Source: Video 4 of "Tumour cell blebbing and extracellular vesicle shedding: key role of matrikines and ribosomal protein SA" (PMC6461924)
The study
The authors treat cultured human tumour cells, mainly HT-1080 fibrosarcoma cells, with elastin degradation products (EDPs, soluble peptides made from purified bovine elastin). They examine cell shape, cell surface and released material, and look for the receptor and signalling involved.

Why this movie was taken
It follows two neighbouring cells in the presence of EDPs (50 µg/mL in the live-imaging methods). The green label is most likely GFP-Hsp90, stably expressed in HT-1080 cells; this video's caption does not name it. Whole cells were captured as spinning disk confocal Z-stacks (63x objective, 0.5 µm steps) and displayed in Imaris as a single 3D view inside a gridded box, apparently as rendered surfaces. The methods give about 22 s between stacks for 20 min; the printed clock runs from about 9:00 to 22:18 (min:s) over 60 frames. Scale bar 10 µm. There is no untreated control in this movie.

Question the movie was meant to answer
How do the cells and the space around them change over time with EDPs, and is there any interaction between the two cells?

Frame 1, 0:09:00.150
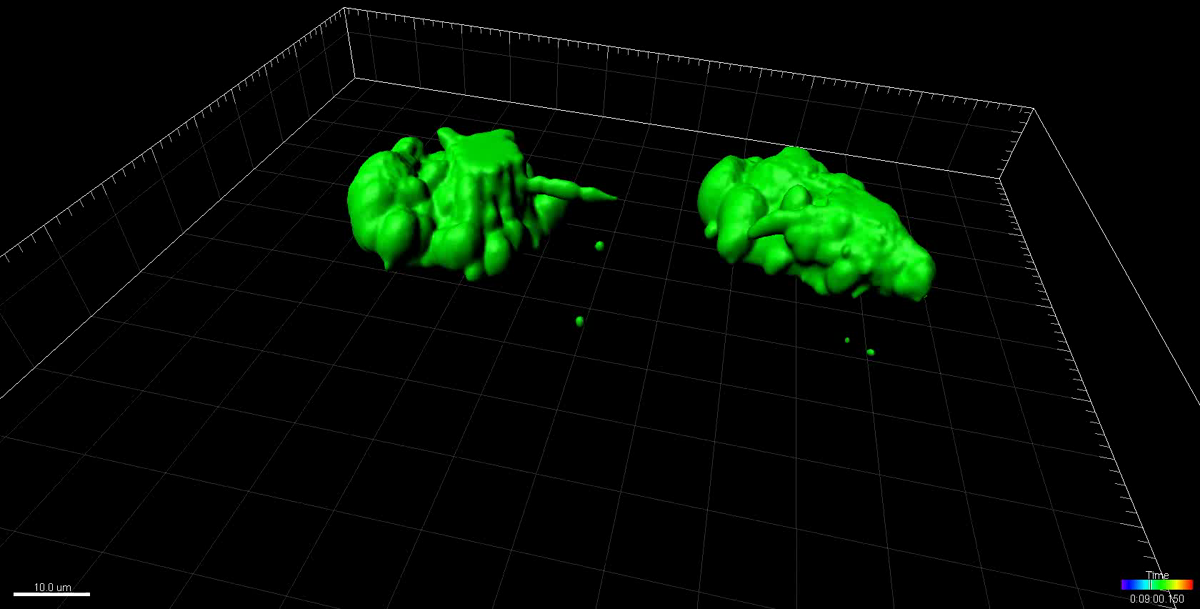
Two HT-1080 fibrosarcoma cells lie close together in medium containing soluble elastin peptides, the kind of fragments proteases release when a tumour degrades elastic matrix. In other work such peptides bind cell-surface receptors and promote invasion and protease release. The label, probably GFP-Hsp90, is a largely cytosolic chaperone, so the rendered surface outlines cytoplasm rather than plasma membrane, and very thin membrane processes could be missed. Cell shape depends on the actomyosin cortex: where it contracts and weakens or detaches, pressure pushes out rounded blebs, while actin polymerization drives slender protrusions. The movie asks whether cells in EDPs remodel, shed material or make contact.

By this first frame, both cells are already compact and covered in rounded lobes, as expected of a contractile, blebbing, amoeboid-like state rather than a flat, spread one. The left cell also extends a tapering, slightly beaded process roughly 10 µm long toward its neighbour, without reaching it. Because it contains label, it holds cytoplasm; whether actin or microtubules support it is unknown. Its flat top is probably where the Z-stack ends. Four small, separate bodies lie nearby, possibly released vesicles, though debris or sub-threshold connections remain possible. Without an untreated control, none of this can yet be attributed to EDPs.

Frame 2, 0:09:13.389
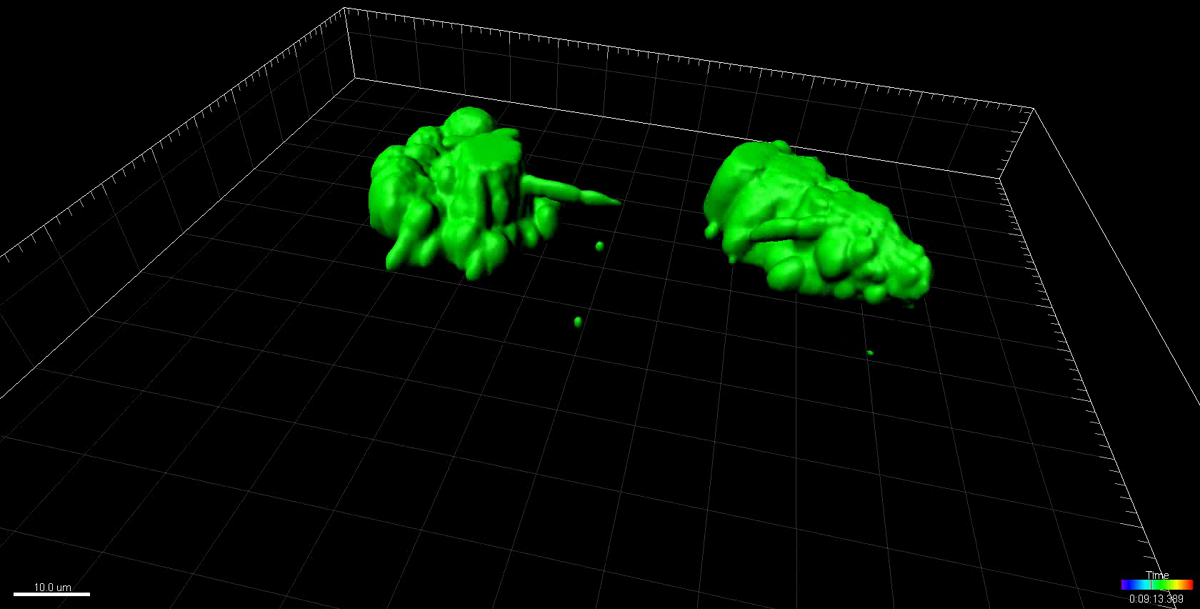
Both cells are actively blebbing, which turns the rounded lobes seen at the start from a static shape into a fast process. Within 13 s the left cell raises a smooth dome about 6 µm wide at its rear upper edge, while its side facing away from the neighbour draws inward and a lobe near its base becomes a blunt finger. Outflow on one side with withdrawal on another fits cortical contraction pressurizing the cytoplasm and driving it out where the cortex is weak or detached; in other cells, blebs also expand within seconds. The right cell similarly smooths its side facing the left cell and bulges anew along its lower margin.

The slender process barely changes length or direction, so it is probably held by an internal cytoskeleton or by adhesion. The two bodies near the left cell stay put, whereas free micron-sized particles should drift, so they are probably attached to the substrate. One body near the right cell disappears, possibly just below the rendering threshold.

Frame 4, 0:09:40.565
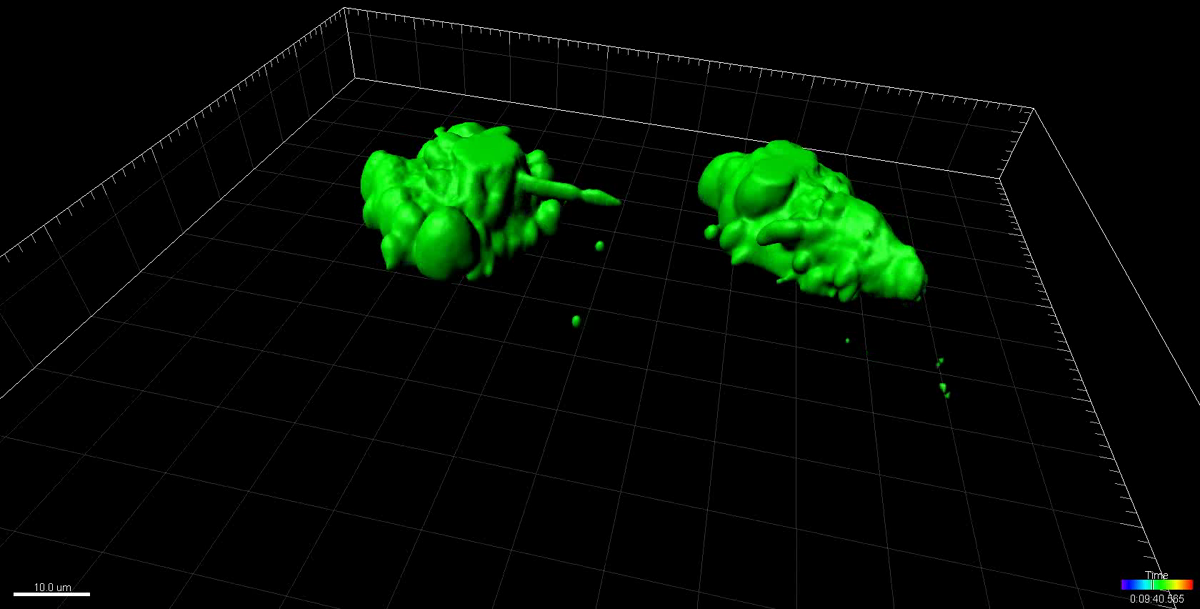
The blebs now run through a cycle, with old ones pulled in as new ones inflate elsewhere. The left cell's rear dome, still rounded at about 9:27, has sunk into a low, wrinkled surface by 9:40. Over the same 13 s, a smooth bleb roughly 8 µm across swells near the front base, and smaller ones appear above the slender process. In other cells, actin and myosin reassemble under a bleb's membrane and crumple it inward; that probably happens here, with the cytoplasm driven toward weaker cortex. The right cell likewise pushes large, rounded lobes from its upper end, where it had been smooth, while bulges along its lower margin shrink.

The process keeps its length and still falls short of the neighbour, so no contact is visible. Several tiny bodies appear about 10 µm beyond the right cell's far end. Neither cell is seen pinching them off, so they may be shed vesicles, drifting debris or specks crossing the rendering threshold.

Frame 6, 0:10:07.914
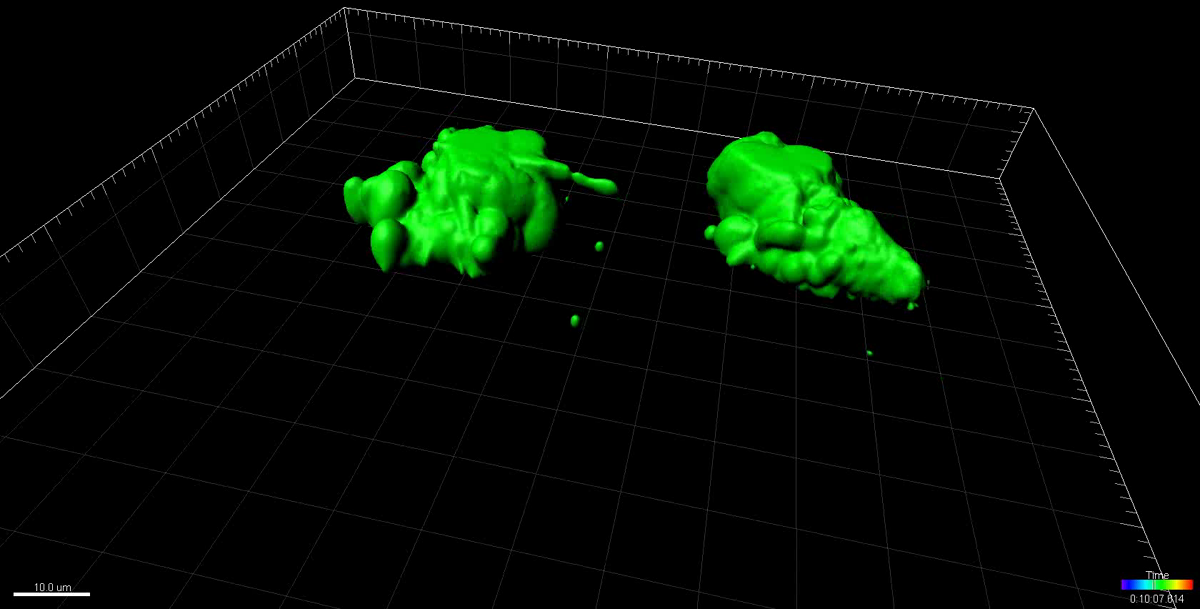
The left cell shifts its blebbing to the side facing away from its neighbour, so outflow is not locked to one front. The large front bleb shrinks within about 14 s and by 10:07 has given way to a ridged surface with smaller blebs. Meanwhile the far side swells and ends as several rounded lobes with narrow bases, as expected if cytoplasm is pushed through local gaps in the cortex. Toward the neighbour, a smooth, elongated bulge replaces a row of small blebs. In the right cell, separate upper lobes give way to one broad dome while the tapered end stays finely wrinkled, suggesting regional differences in cortical strength.

The right cell also has a round knob about 2 µm wide at its edge nearest the left cell. It has stayed in place since the first frame, and at 9:54 the cell margin draws back and leaves it standing clear. It is probably a cytoplasm-filled tag stuck to the substrate, and it was there before anything had crossed the gap.

The left cell's slender process keeps its reach, but its tip rounds and a thin neck forms midway. Its cytoplasm has probably redistributed, perhaps by tension-driven pearling; it has neither clearly broken nor made contact. The specks beyond the right cell change from frame to frame, fitting threshold flicker better than steady accumulation of shed material.

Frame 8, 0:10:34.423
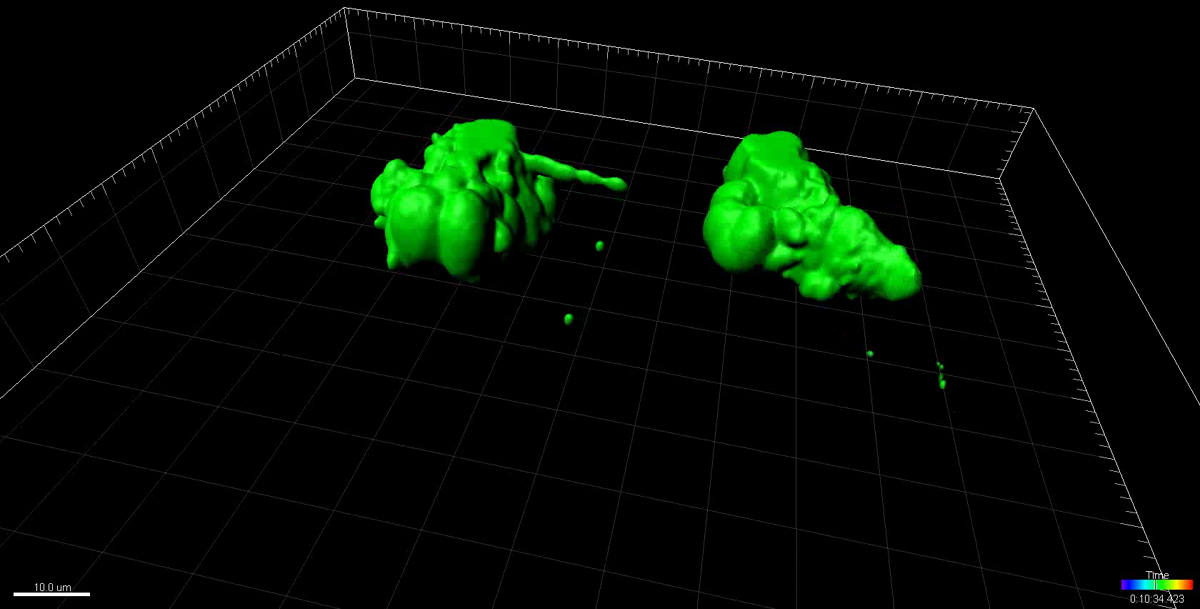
The left cell pulls in the lobes on its far side while its front inflates, so blebbing returns to a region that had retracted less than a minute earlier. The cortex there has probably weakened again rather than sealed permanently. Several front blebs are already swelling by 10:21, and by 10:34 two smooth ones, each roughly 6 µm wide, stand side by side. The cleft between them may mark where cortex still holds the membrane. Toward the neighbour, the single elongated bulge breaks into narrow, upright ridges, suggesting uneven retraction.

The right cell shrinks its broad upper dome as a large bleb grows from small lobes on the side facing the left cell, probably as pressurized cytoplasm finds a new outlet; it swells over the round knob there. By 10:34 creases cross its top, perhaps early cortical reassembly.

The slender process refills its neck, so the narrowing was reversible and not a step toward release. Its tip gains at most about 1 µm, without contact. Beyond the right cell's tapered end, a short row of specks reappears within about 1 µm of where one stood at 9:40. That fits a faint, fixed thread or residue crossing the detection threshold better than newly released vesicles.

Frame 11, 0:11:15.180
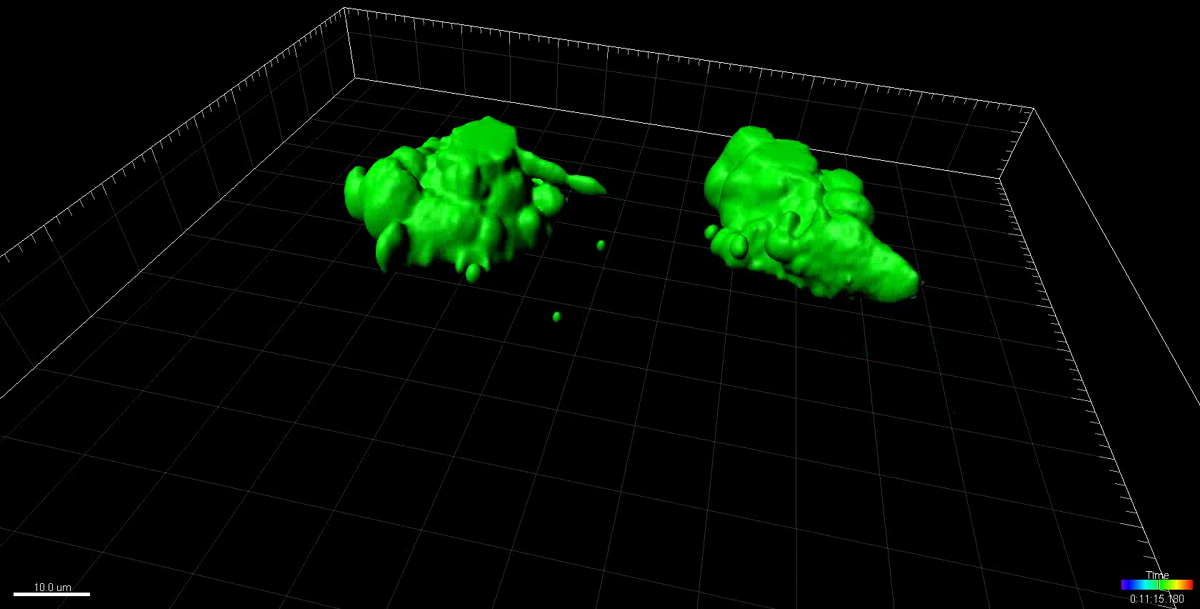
The left cell redirects its blebbing from the front to the side facing away from its neighbour. Its paired front blebs broaden into one mass by 11:01 and are a low, ridged surface by 11:15, while smooth lobes swell on the far side. That timing suggests retraction in one region feeds outflow in another. Small buds also form along its base. A round one on the far side looks severed at 10:47, but it lengthens into a lobe by 11:01 and is clearly joined to the cell by 11:15, so it was probably narrow-necked rather than shed.

The slender process now pulls back about 3 µm, mostly between 10:47 and 11:01, and its tip thickens into a spindle, as if cytoplasm is drawn back along it. Contact becomes less likely for now.

The right cell loses its large neighbour-facing bleb within 13 s, then inflates its upper end and several smaller blebs. As that bleb withdraws, the round knob beneath it is uncovered in its old place, which supports its attachment to the substrate.

Of the two bodies near the left cell, the farther one creeps 1–2 µm, so my earlier inference of substrate attachment is weaker for it. The specks beyond the right cell vanish, arguing against accumulation.

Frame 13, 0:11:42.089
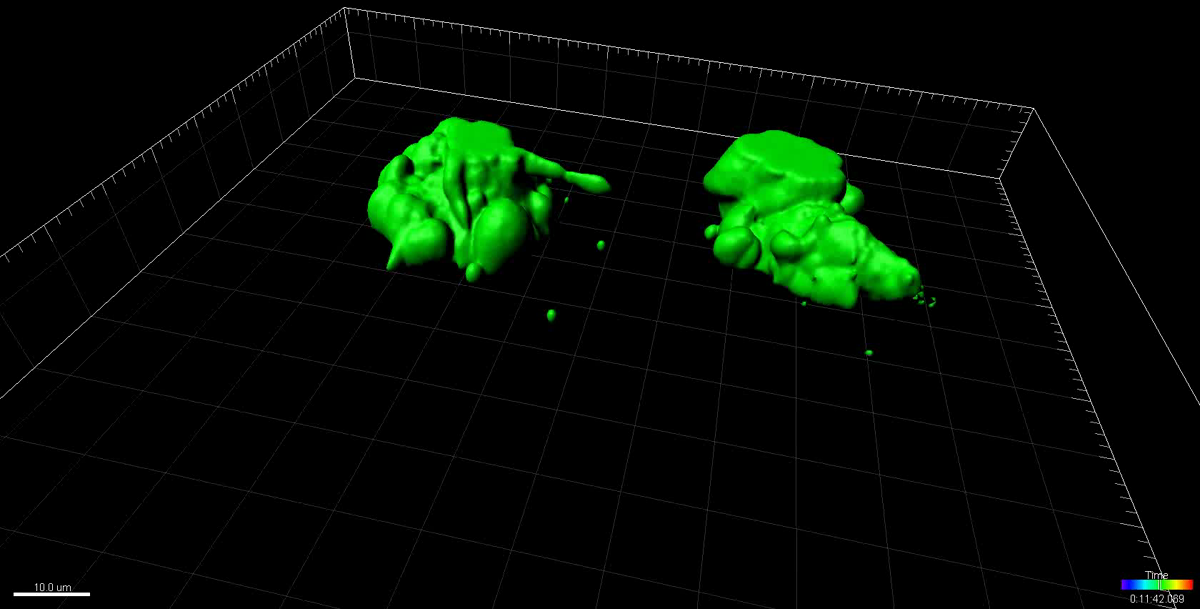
The left cell sends its blebbing back to the front, repeating the earlier alternation. Its far side draws in by about 3 µm, and a smooth bleb roughly 10 µm long swells from the front base, almost all of it after 11:28. Beside it the surface folds into deep upright ridges, probably cortex under tension that still holds the membrane. The small bud at the base and a pointed tip on the far side barely move as lobes reshape around them, so both may be anchored to the substrate. The slender process keeps its neck and reach, still without contact.

The right cell pushes cytoplasm into its upper end, which widens steadily into a broad dome, flat where the stack probably ends. A crease below it may mark a contractile band.

Specks cluster against the right cell's tapered end by 11:42. They could be newly shed vesicles or beaded remnants of thin fibres, but no pinching off is visible. One isolated speck at 11:28 and 11:42 lies exactly where one lay in the first frame. It is probably a substrate-bound spot that drops in and out of the rendering, not drifting material.

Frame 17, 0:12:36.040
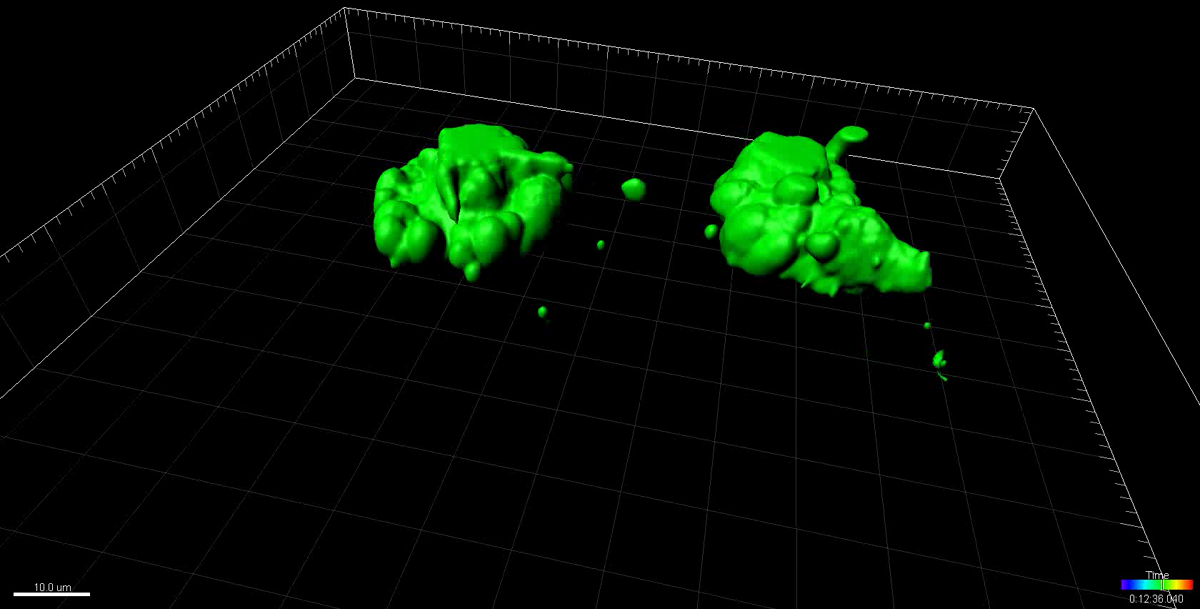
The left cell appears to shed the tip of its slender process, the clearest candidate release so far. The neck thins to a thread by 11:55. By 12:09 a cytoplasm-containing body about 3 µm wide lies apart from a beaded stump, which has shortened by 12:36. Tension and pearling probably drained the neck until it broke. The body first keeps a point aimed back at the cell, then rounds up and moves fastest toward the neighbour after 12:22, as if a tether too thin to render had let go. That travel could be simple drift, and it has not made contact. The earlier refilling of the neck only delayed this outcome.

The right cell shrinks its upper dome while a smooth bleb roughly 10 µm wide swells from its neighbour-facing base, mostly after 12:09. A curved, stalked protrusion also appears behind its upper end within the last 13 s. Specks again line up beyond its tapered end, now including a larger curved piece, which fits a beaded, barely detectable fibre or shed fragments.

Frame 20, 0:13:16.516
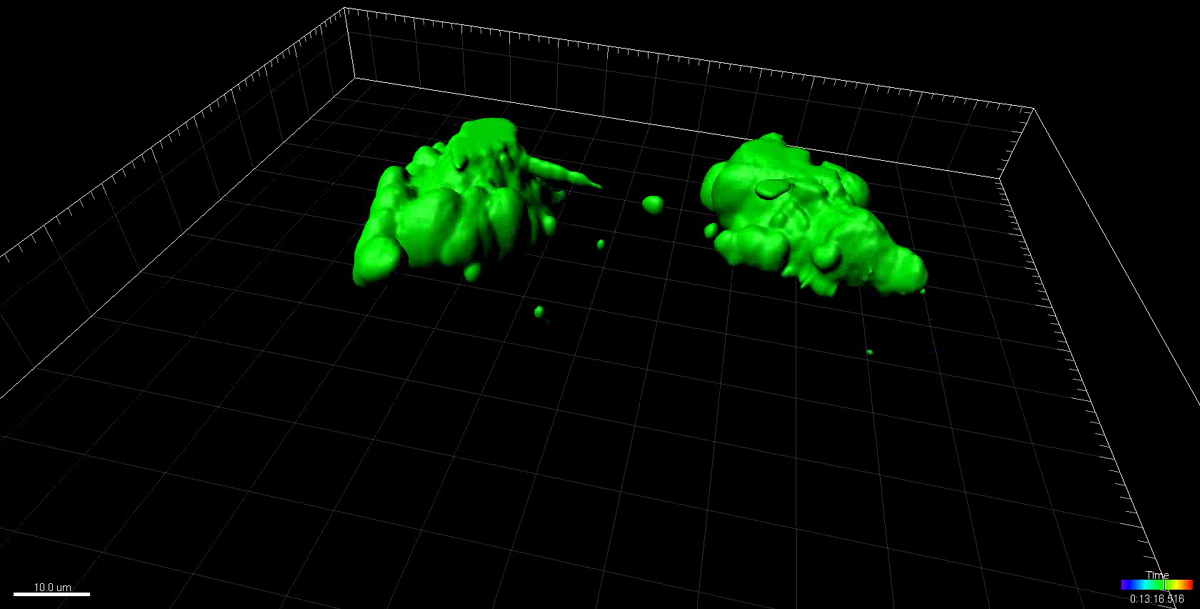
The left cell sends a slender process back out along the line where its old tip broke away. The stump sharpens by 12:49, then by 13:02 a thin, beaded tip reaches about 4 µm farther toward the neighbour, and by 13:16 the process has thickened. Either actin-driven regrowth or cytoplasm refilling a surviving thread could do this. The latter would weaken the case for complete severance, although the gap to the shed body stays clear. That body moves another 3 µm or so toward the right cell without touching it.

Meanwhile the left cell inflates large front blebs by 13:02, then pushes a long lobe outward at its far-side base as they flatten. Its neighbour-facing flank shrinks into small tags, perhaps retraction remnants, which also exposes more of the process. The basal bud holds its place, supporting anchorage.

The right cell retracts its basal bleb while its upper end bulges, and its stalked protrusion sinks into a rounded lobe rather than detaching. The fragments beyond its tapered end are gone by 12:49, so they do not accumulate there.

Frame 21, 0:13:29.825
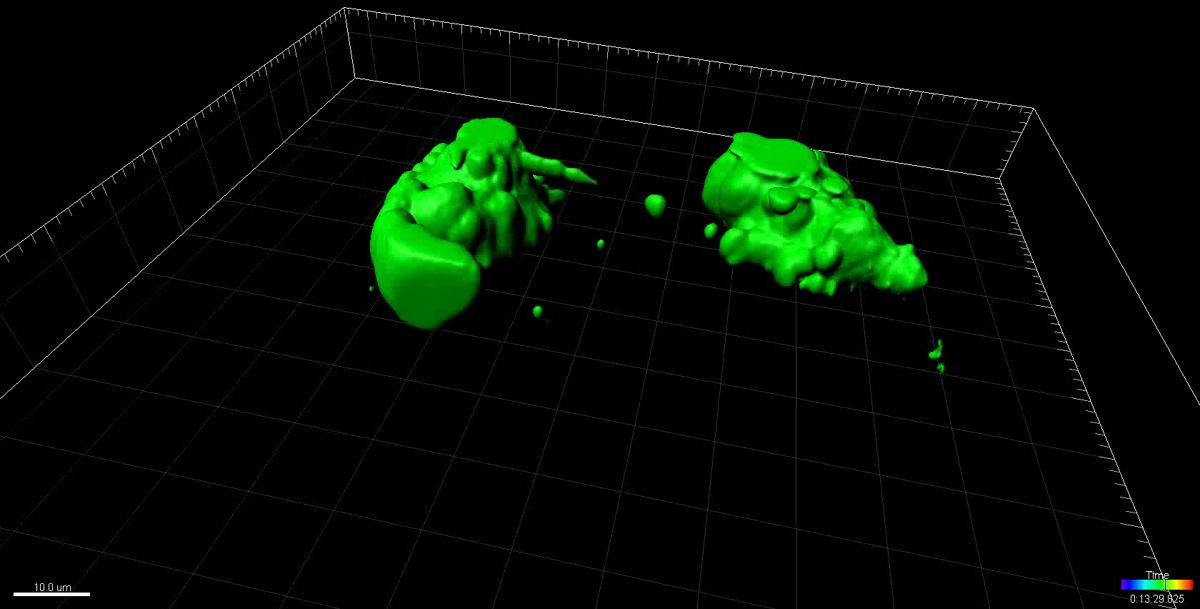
The left cell vents into one giant bleb, the largest so far. Within 13 s the lobe on its far side balloons into a smooth bulge roughly 13 µm across, while the neighbouring front blebs shrink and the flank toward the other cell tightens into upright ridges. This opposite change suggests that cortical contraction drives cytoplasm through one large, weakly supported region, relieving pressure elsewhere. The bulge's lack of wrinkles fits membrane that has little contractile cortex yet, although water entry could add to its volume. Its front is too perfectly flat for a membrane under pressure and probably reflects a limit of the scan or rendering, so its true volume is uncertain. The basal bud is no longer visible, either engulfed or hidden by the bulge, so its anchorage cannot be judged.

The regrown process keeps its reach but does not advance, and the shed body stalls short of the right cell, so there is still no contact. The right cell again inflates its upper end, while its tapered end narrows and wrinkles. Small fragments reappear beyond that end, in the same zone as at 12:36 and without visible pinching off, which fits a fixed, faint thread better than fresh release.

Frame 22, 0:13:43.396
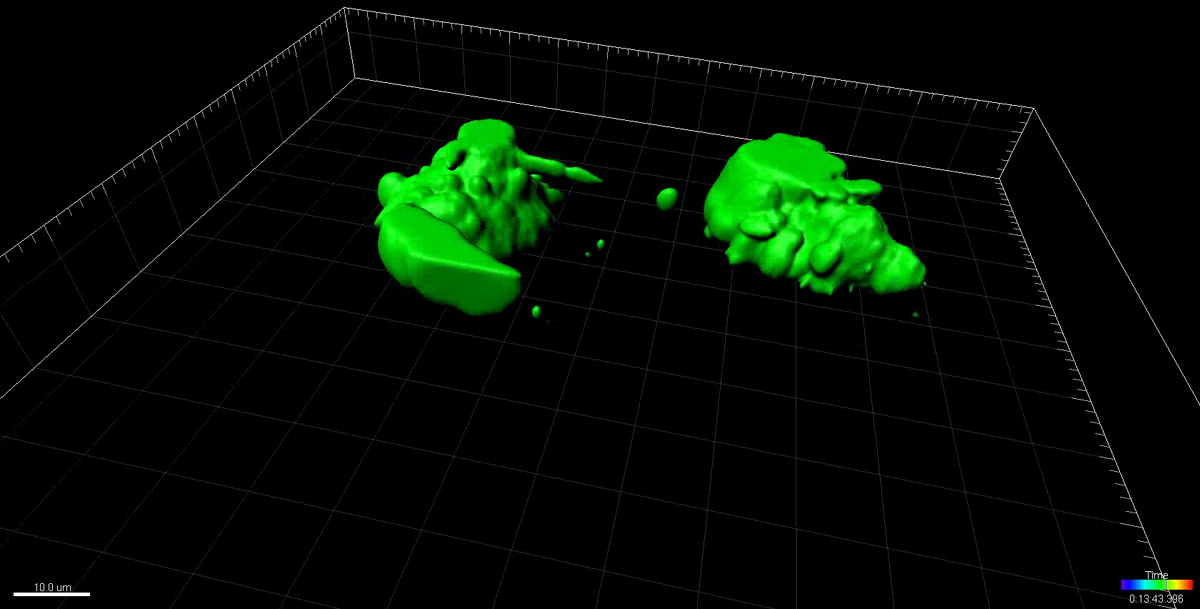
The left cell's giant bleb now travels around its flank instead of simply inflating or collapsing. Its smooth leading end sweeps about 5 µm toward the neighbour's side, while its outer margin draws in and a separate rounded bleb swells on the far side. This resembles the "circus movements" of other blebbing cells, where the membrane peels from the cortex ahead while cortex re-forms behind. That may be happening here, although one step cannot establish sustained rotation. The bleb now reaches the top of the recorded volume, so it is as tall as the imaged cell rather than confined to its base. Its flat faces and sharp edges probably reflect that limit and movement during the scan.

The right cell broadens its upper end and extends a finger about 4 µm long behind it, near where its earlier stalked protrusion sank back, so that site may be repeatedly weak.

The shed body elongates slightly and moves nearly 2 µm closer to the right cell, so its earlier stall was brief, but a gap of roughly 3 µm remains. The regrown process barely advances. Most fragments beyond the right cell's tapered end disappear again.

